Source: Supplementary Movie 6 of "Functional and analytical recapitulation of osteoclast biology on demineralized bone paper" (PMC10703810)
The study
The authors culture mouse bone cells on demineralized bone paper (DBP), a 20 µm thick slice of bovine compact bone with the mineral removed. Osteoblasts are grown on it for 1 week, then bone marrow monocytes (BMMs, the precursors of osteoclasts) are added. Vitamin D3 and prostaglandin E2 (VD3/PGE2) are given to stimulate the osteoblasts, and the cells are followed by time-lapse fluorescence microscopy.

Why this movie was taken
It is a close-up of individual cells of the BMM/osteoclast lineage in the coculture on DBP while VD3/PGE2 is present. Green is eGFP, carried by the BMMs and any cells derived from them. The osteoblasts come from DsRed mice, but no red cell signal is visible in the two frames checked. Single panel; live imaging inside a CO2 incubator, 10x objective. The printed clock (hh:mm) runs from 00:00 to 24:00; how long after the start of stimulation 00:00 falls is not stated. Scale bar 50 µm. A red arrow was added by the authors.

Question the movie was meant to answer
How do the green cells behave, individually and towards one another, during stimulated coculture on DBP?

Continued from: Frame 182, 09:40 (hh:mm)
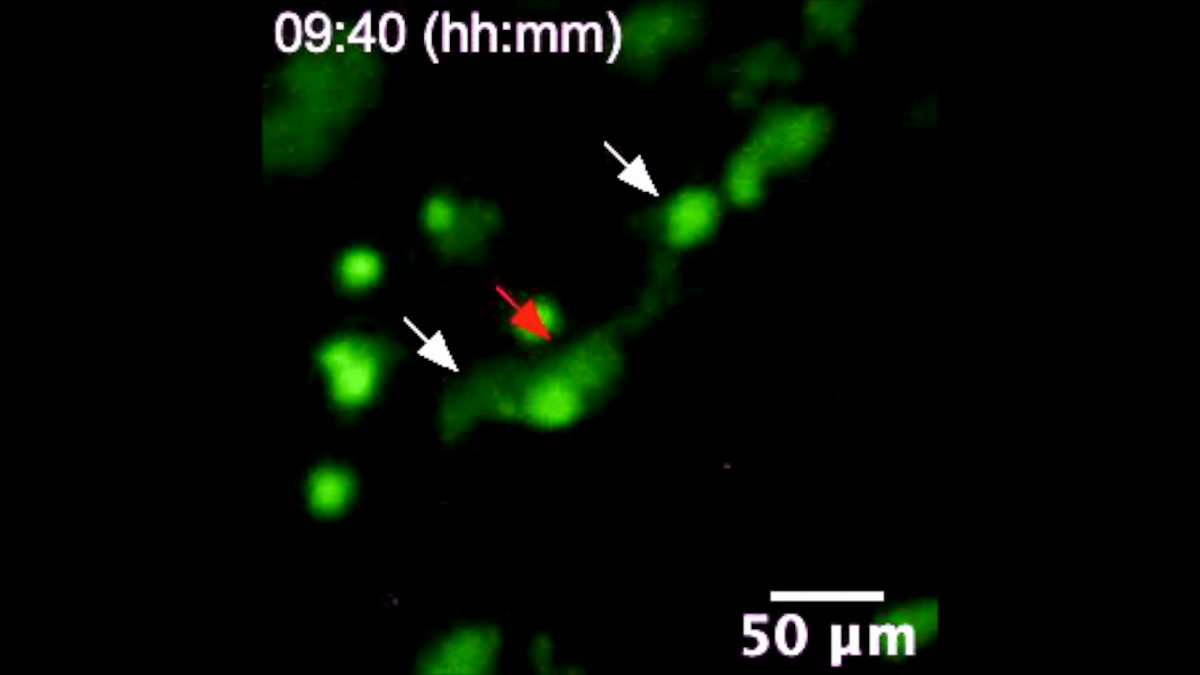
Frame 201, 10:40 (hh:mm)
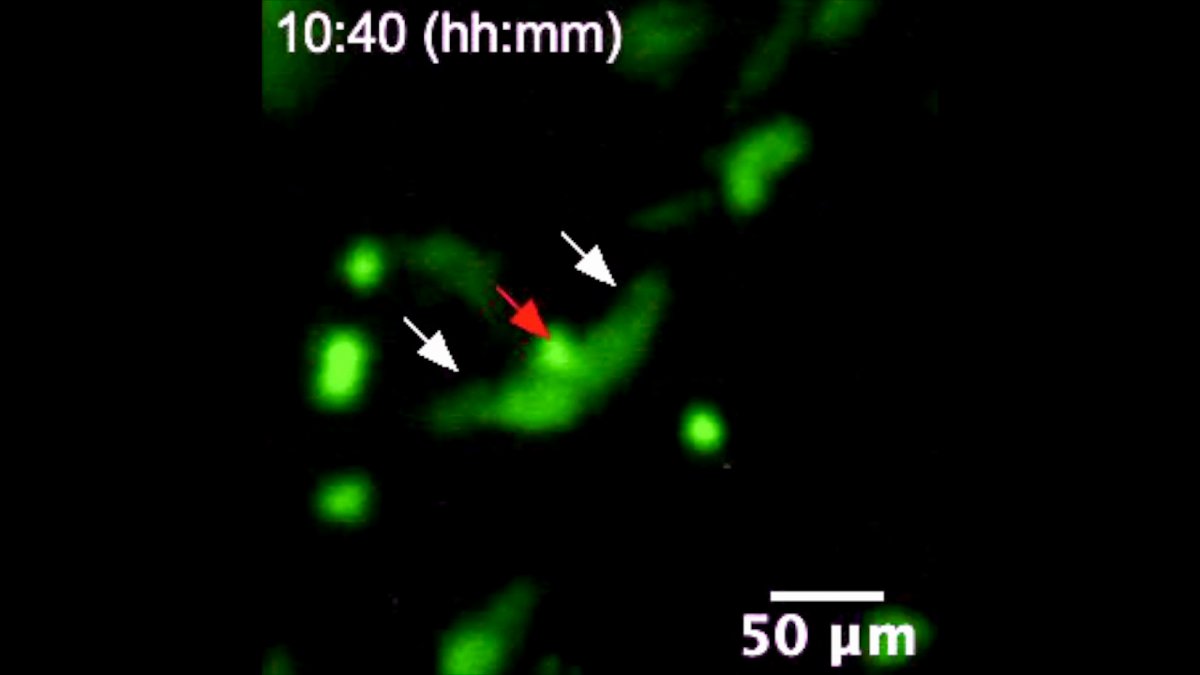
The former migrating precursor is drawn into the merged cell, making a strong new fusion candidate. By 10:00 its strand has thickened and brightened while the merged cell tapers toward it. By 10:20 its round body is gone, replaced by a long, smooth arm continuous with the merged cell; by 10:40 the arm is shorter and thicker, with nearly even eGFP. The whole assembly then holds as much eGFP as its separate parts did, so the precursor came in entire. Cytoplasm probably flowed through the strand, perhaps by actomyosin contraction, but the precursor could instead have crawled along it and stayed tightly apposed. A dim sliver near its old position may be a retraction remnant or another cell's process.

A small round cell also docks on the merged cell at 10:00 and remains a bright bump, so stacking is likelier than fusion so far. The dim precursor opposite stays attached and visibly dimmer.

The merged cell's bright end evens out by 10:00 just as a bright round cell appears about 55 µm away. The newcomer did not come from it: once the docked cell is discounted, the merged cell and dim precursor lose no eGFP. The newcomer therefore probably settled from above the focal plane.

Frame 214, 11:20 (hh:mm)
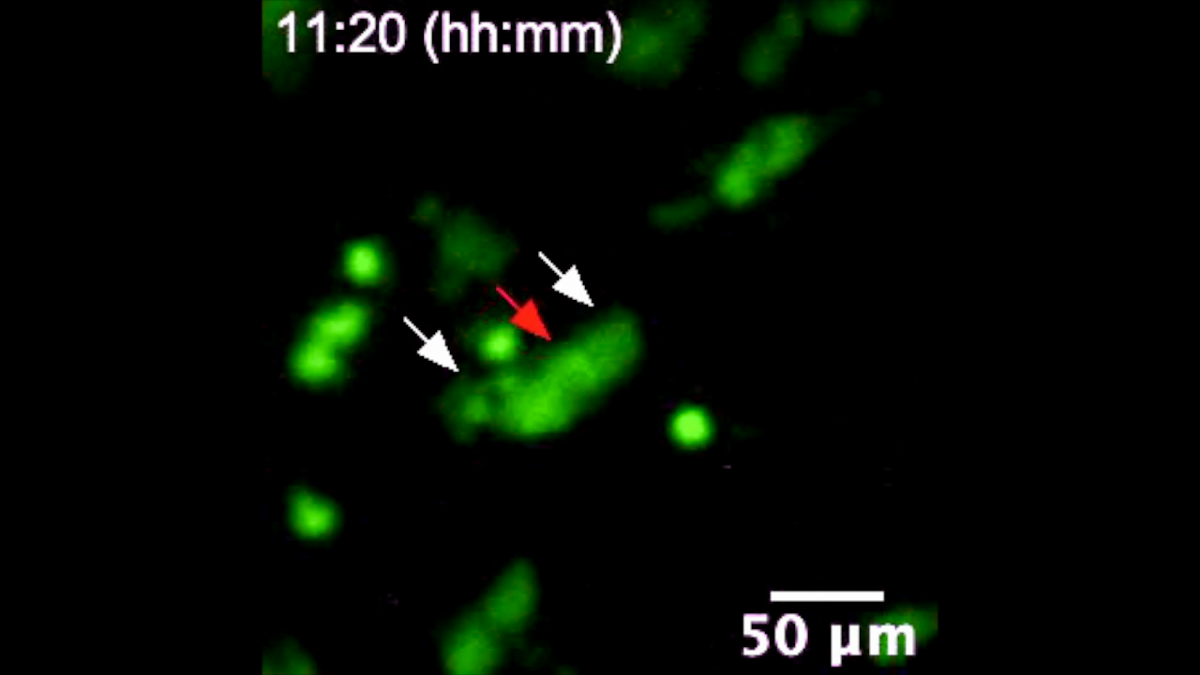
The merged cell keeps the migrating precursor it drew in and contracts around it, so this fusion candidate strengthens. The arm's tip retracts about 20 µm and its width evens out, leaving one broad body roughly 80 µm long without a waist. Cortical actomyosin is probably rounding up shared cytoplasm, although tightly apposed cells could also shorten together.

The small docked round cell shifts along the surface by 11:00, then stands clear at 11:20 about 25 µm from its docking site, confirming transient adhesion. The dim precursor at the opposite end broadens against the merged cell. By 11:20 it contains brighter patches and its border is harder to trace. This could be early cytoplasmic exchange, but sharper focus may also reveal uneven thickness or overlap, and most of it remains dimmer.

Nearby, a compact bright body opens into two joined lobes, probably a cell pair. The dim cell above pulls back from the merged cell, then reaches toward the released round cell, continuing to sample partners.

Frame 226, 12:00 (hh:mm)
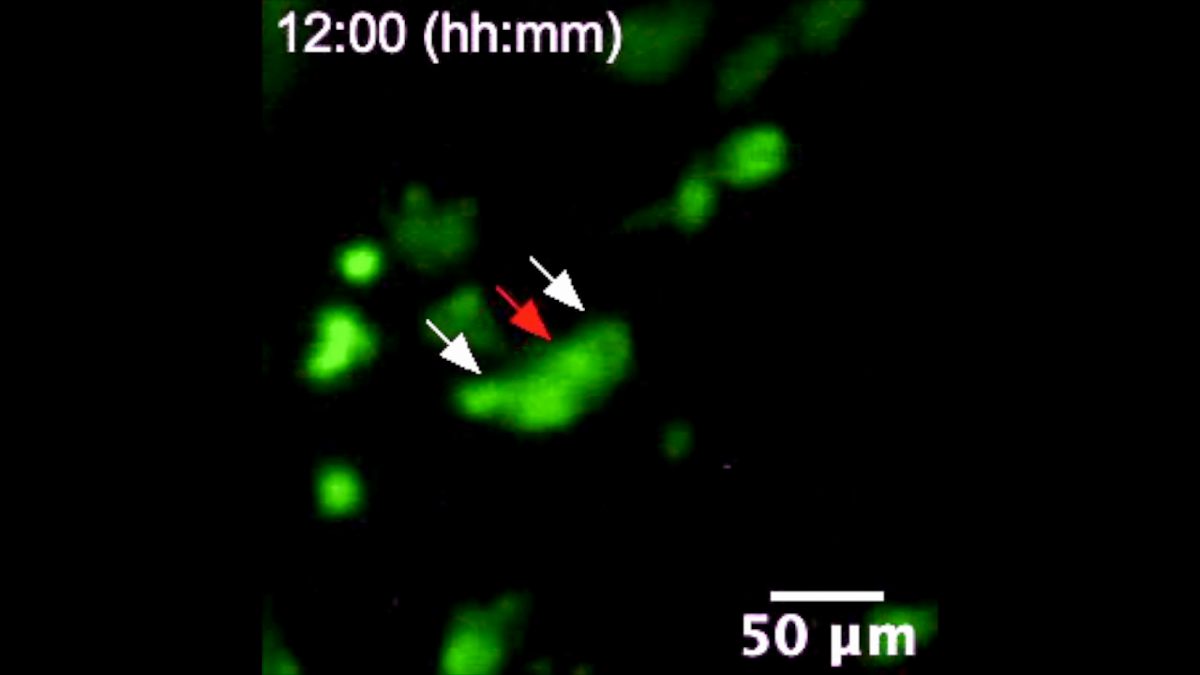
The merged cell appears to incorporate the dim precursor at its end, the third fusion candidate here. By 11:40 the precursor's patchy, dim body has narrowed, and by 12:00 a short, smooth lobe nearly as bright as the main body takes its place, while the whole unit shortens from about 100 to 85 µm. Shared cytoplasm could equalize eGFP this way, but contraction would also thicken and brighten the precursor.

A second reading is serious: a dim body appears around the released round cell as the dim end shrinks. The round cell probably flattened, losing its bright core and reaching about 30 µm by 12:00, but the precursor may instead have crawled off, leaving a brighter overlapping cell behind. The group's total eGFP is unchanged, and the dim body carries about as much as either cell did, so amount alone does not decide.

On the other side, the bright round cell that arrived at 10:00 probably dies: its eGFP is steady until 11:40, then falls by about 85% within 20 minutes, leaving a small faint body in the same place. A ruptured membrane would release cytosolic eGFP this way, whereas a cell leaving focus would blur and widen. Farther away, the elongated cell and its small partner pull apart to a narrow neck, again favouring adhesion over fusion.

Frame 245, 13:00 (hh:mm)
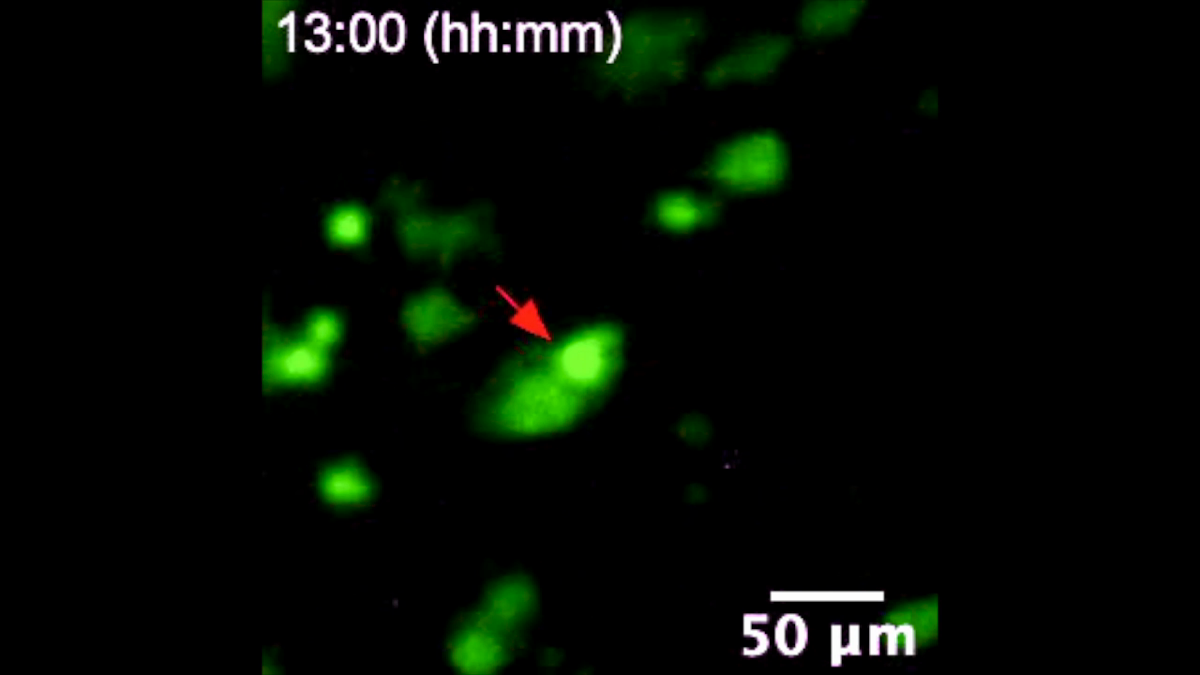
The merged cell pulls its end lobe inward and broadens from a crescent into an oval, as if the cortex were tightening around the newest partner. However, the third fusion candidate now looks less certain. The lobe curls into a bright-tipped hook by 12:20. By 12:40 a compact bright spot about 15 µm across lies near the cell's edge beside a second bright region, and by 13:00 one intense body about 20 µm across remains where the second was. A still-separate round cell may therefore have crawled over the merged cell; the alternative is that cytoplasm thickened around nuclei gathering within a syncytium. The authors drop the two partner arrows, probably because they judge fusion complete.

The dim neighbour rounds up, then flattens again, remaining clear of the merged cell. The bright compact cell farther out resolves into two bodies, supporting a pair, while the elongated cell's small partner retracts its tail as their neck largely disappears, again favouring reversible adhesion.

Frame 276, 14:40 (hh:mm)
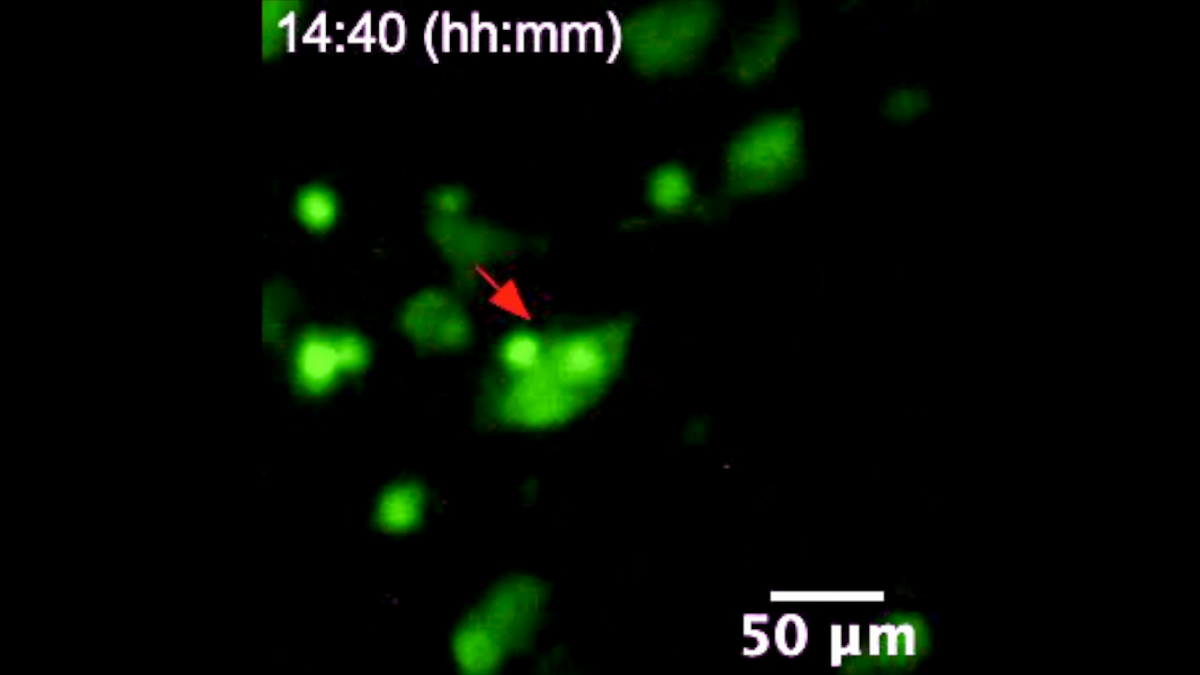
The merged cell keeps its footprint of roughly 70–80 µm while bright bodies shift within it, favouring small precursors crawling over it rather than complete fusion. The single bright body stretches by 13:20, gives way to two patches at 14:00, then by 14:40 two compact bodies, each 15–20 µm across, sit about 25 µm apart. One lies sharply outlined at the edge, and no neighbour was seen arriving there. Free eGFP should even out in shared cytoplasm, so these may be unfused cells, weakening the third fusion candidate. Cytoplasm heaped around moving nuclei remains possible.

The bright pair farther out overlaps into one outline by 13:40–14:00, then shows two lobes again, so it had probably stacked. The elongated cell's small partner rebuilds a thin process by 13:40, then rounds up, leaving faint strands. Another round precursor migrates about 35 µm toward the merged cell's side after 13:40, though attraction is unproven.

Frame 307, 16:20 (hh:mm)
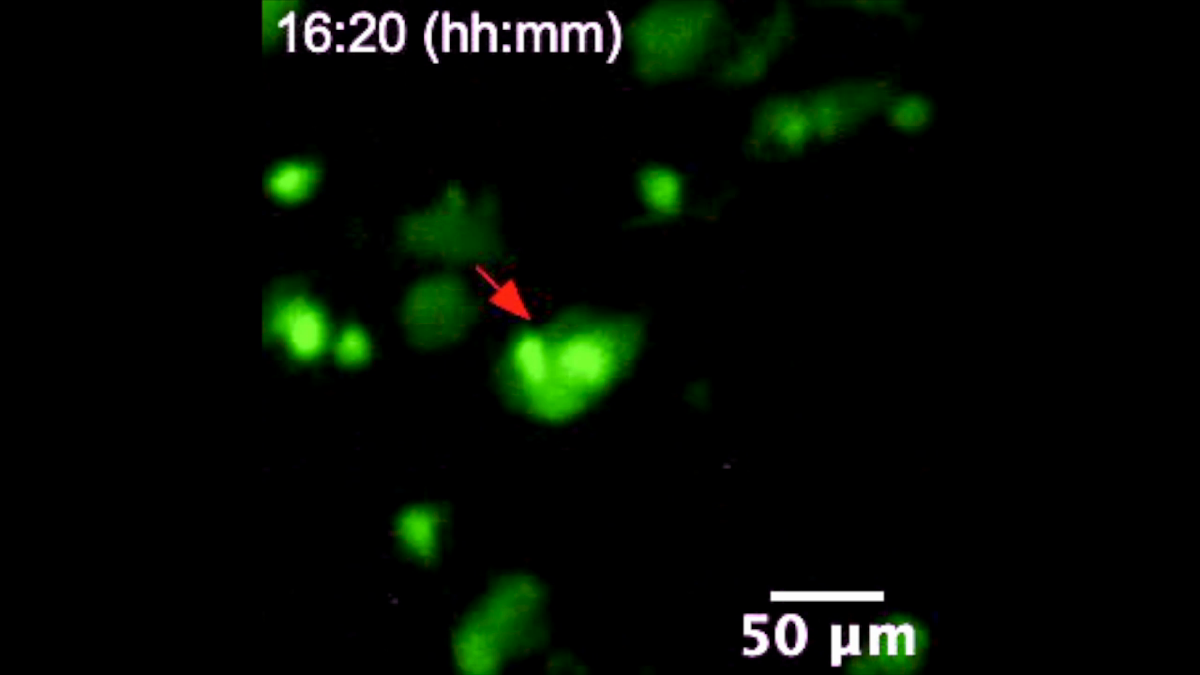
The merged cell keeps the compact body at its edge and neither gains nor loses a visible partner. That body changes from round to oval by 15:00 and slides and stretches along the edge, yet stays distinct in every image except 16:00, when it blends with a broader bright region; by 16:20 it is a separate oval again. Freely shared eGFP should not stay apart this long, so an unfused cell riding on the surface fits best, though a thick lobe of the same cell remains possible. The broader bright region shifts shape more loosely, as thick cytoplasm around nuclei would; in a nuclear-stained multinucleated cell from the same study, eGFP is about twice as bright over the clustered nuclei. The dim lower flank also retracts after 15:40.

Its round, dim neighbour probes toward it, reaching out a small knob at 15:00 and tapering close to its edge by 15:40, then withdraws and rounds up, so proximity alone does not commit precursors to fusion. The irregular cell above spreads and reshapes its protrusions while staying largely in place.

The bright pair separates by 16:00, confirming reversible adhesion. Farther away, the formerly elongated cell leaves its small partner, extends a process toward another cell and stretches to about 60 µm. A round body remains distinct at its advancing end at 16:20, so this is contact without demonstrated fusion.

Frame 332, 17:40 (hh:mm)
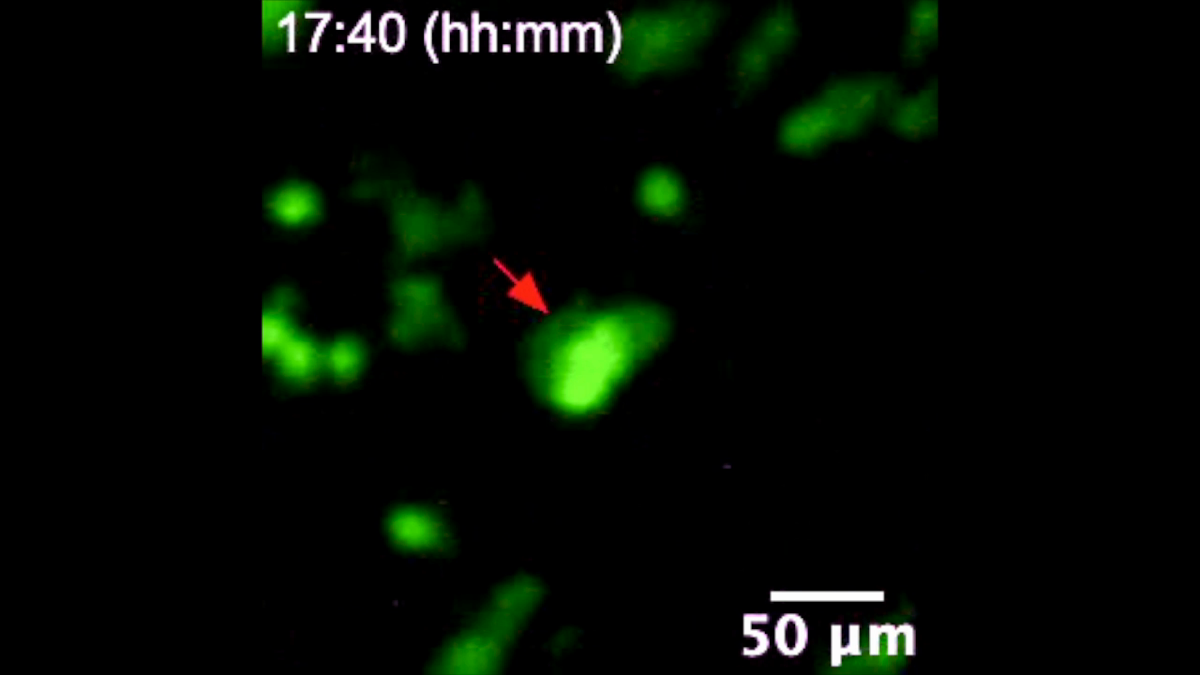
The merged cell gathers its contents toward its middle while the whole body shifts about 10–15 µm away from the dim neighbours. The compact body at its edge stays distinct through 17:20, when it forms a V with the larger bright region, and by 17:40 a single band about 45 µm long lies inside a dimmer, thinner margin. No cell is seen leaving. Nuclei and thick cytoplasm drawing together in a syncytium would fit, but unfused cells bunching on top remain possible.

The two dim neighbours touch narrowly at 16:40, part by 17:00, then reach across with fine processes around a small gap at 17:20; only a faint link remains at 17:40, so their contact is still exploratory.

Farther away, the elongated cell and the round cell at its advancing end pull apart without fusing. The round cell flattens and dims by 16:40, and at 17:00–17:20 only a very faint thread joins the two bodies while the elongated cell probes the other way, toward a compact neighbour. By 17:40 it has shortened back against its former partner, which stays a separate body: adhesion that is lost and regained.

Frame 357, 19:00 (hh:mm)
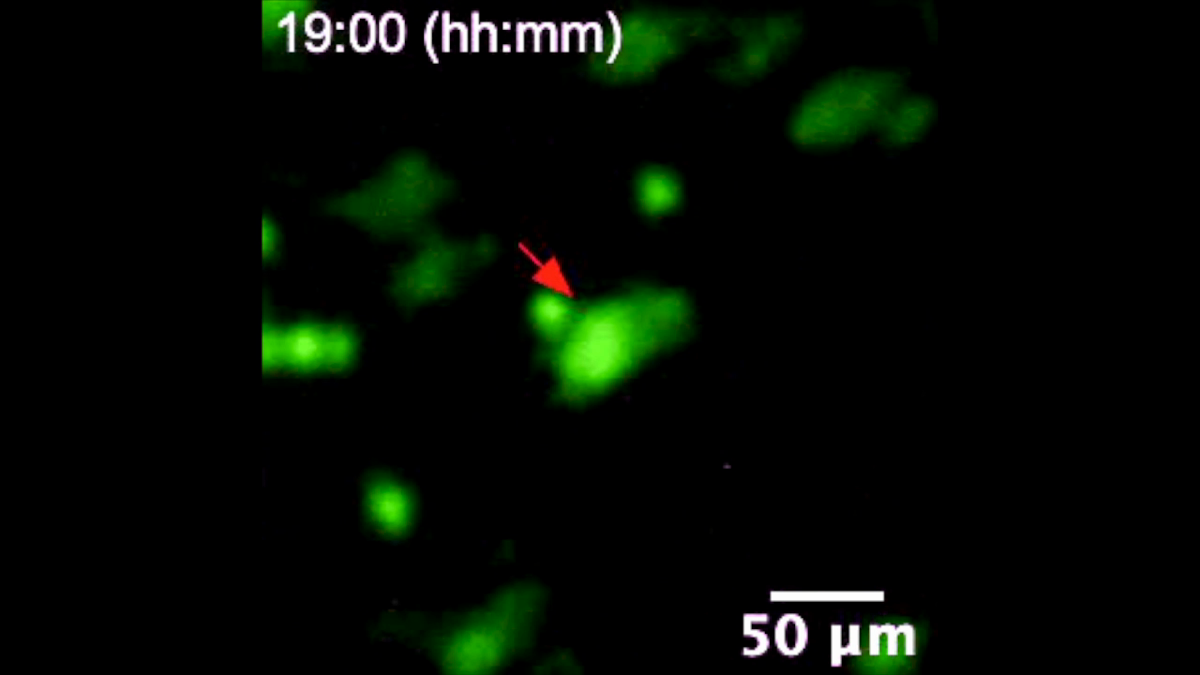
The merged cell now shows a distinct round body at its edge, which weakens the case for one fully shared cytoplasm. Through 18:20 the inner bright band only shifts and stretches. By 18:40 a compact body about 15–20 µm across protrudes on the side facing the dim neighbours, and a notch still sets it off at 19:00. The band meanwhile contracts into a rounder patch about 30 µm wide. No neighbour is seen approaching, so the body was probably an unfused precursor lying on the larger cell and now crawling off. A thick lobe of the same cell, a newcomer from above the focal plane, or budding (osteoclasts can split in other work) remain possible.

The two dim neighbours separate at 18:00, touch end to end at 18:20, then turn alongside each other and stay distinguishable at 19:00. The row of bright round cells straightens but keeps its lobes, again adhesion without evident fusion.

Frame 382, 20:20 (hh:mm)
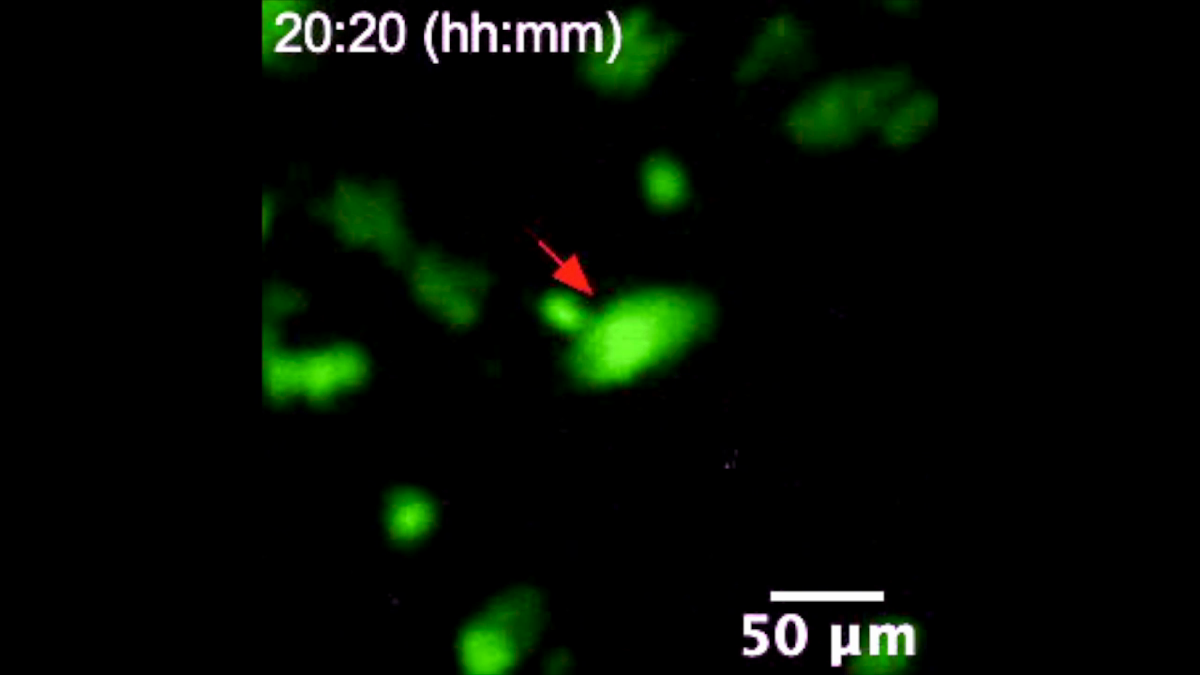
The merged cell rounds up and leaves its edge body outside, strengthening the case that this body is a separate precursor. The body stays about 20 µm long, nearly parts from the larger cell's flank at 20:00, then presses back against it through a narrow neck by 20:20. Meanwhile the merged cell draws in its ragged, dim lower flank, shifts about 10 µm away and becomes a smooth oval roughly 70 µm long, probably by cortical actomyosin contraction. Its bright centre, still sharply set off at 20:00, now grades more evenly into its margin with no loss of total eGFP and no cell seen leaving. That fits thick cytoplasm spreading within one shared body, but a tightly pressed cell flattening over it would look similar.

The upper dim neighbour stretches to about 75 µm at 19:40, then shortens by 20:00 onto the lower one; by 20:20 a dim link joins two distinct bodies, so repeated contact still has not produced evident fusion. The row of bright cells smooths its lobes, probably through tighter packing or overlap. Below, the broad cell retracts its long side process by 19:20.

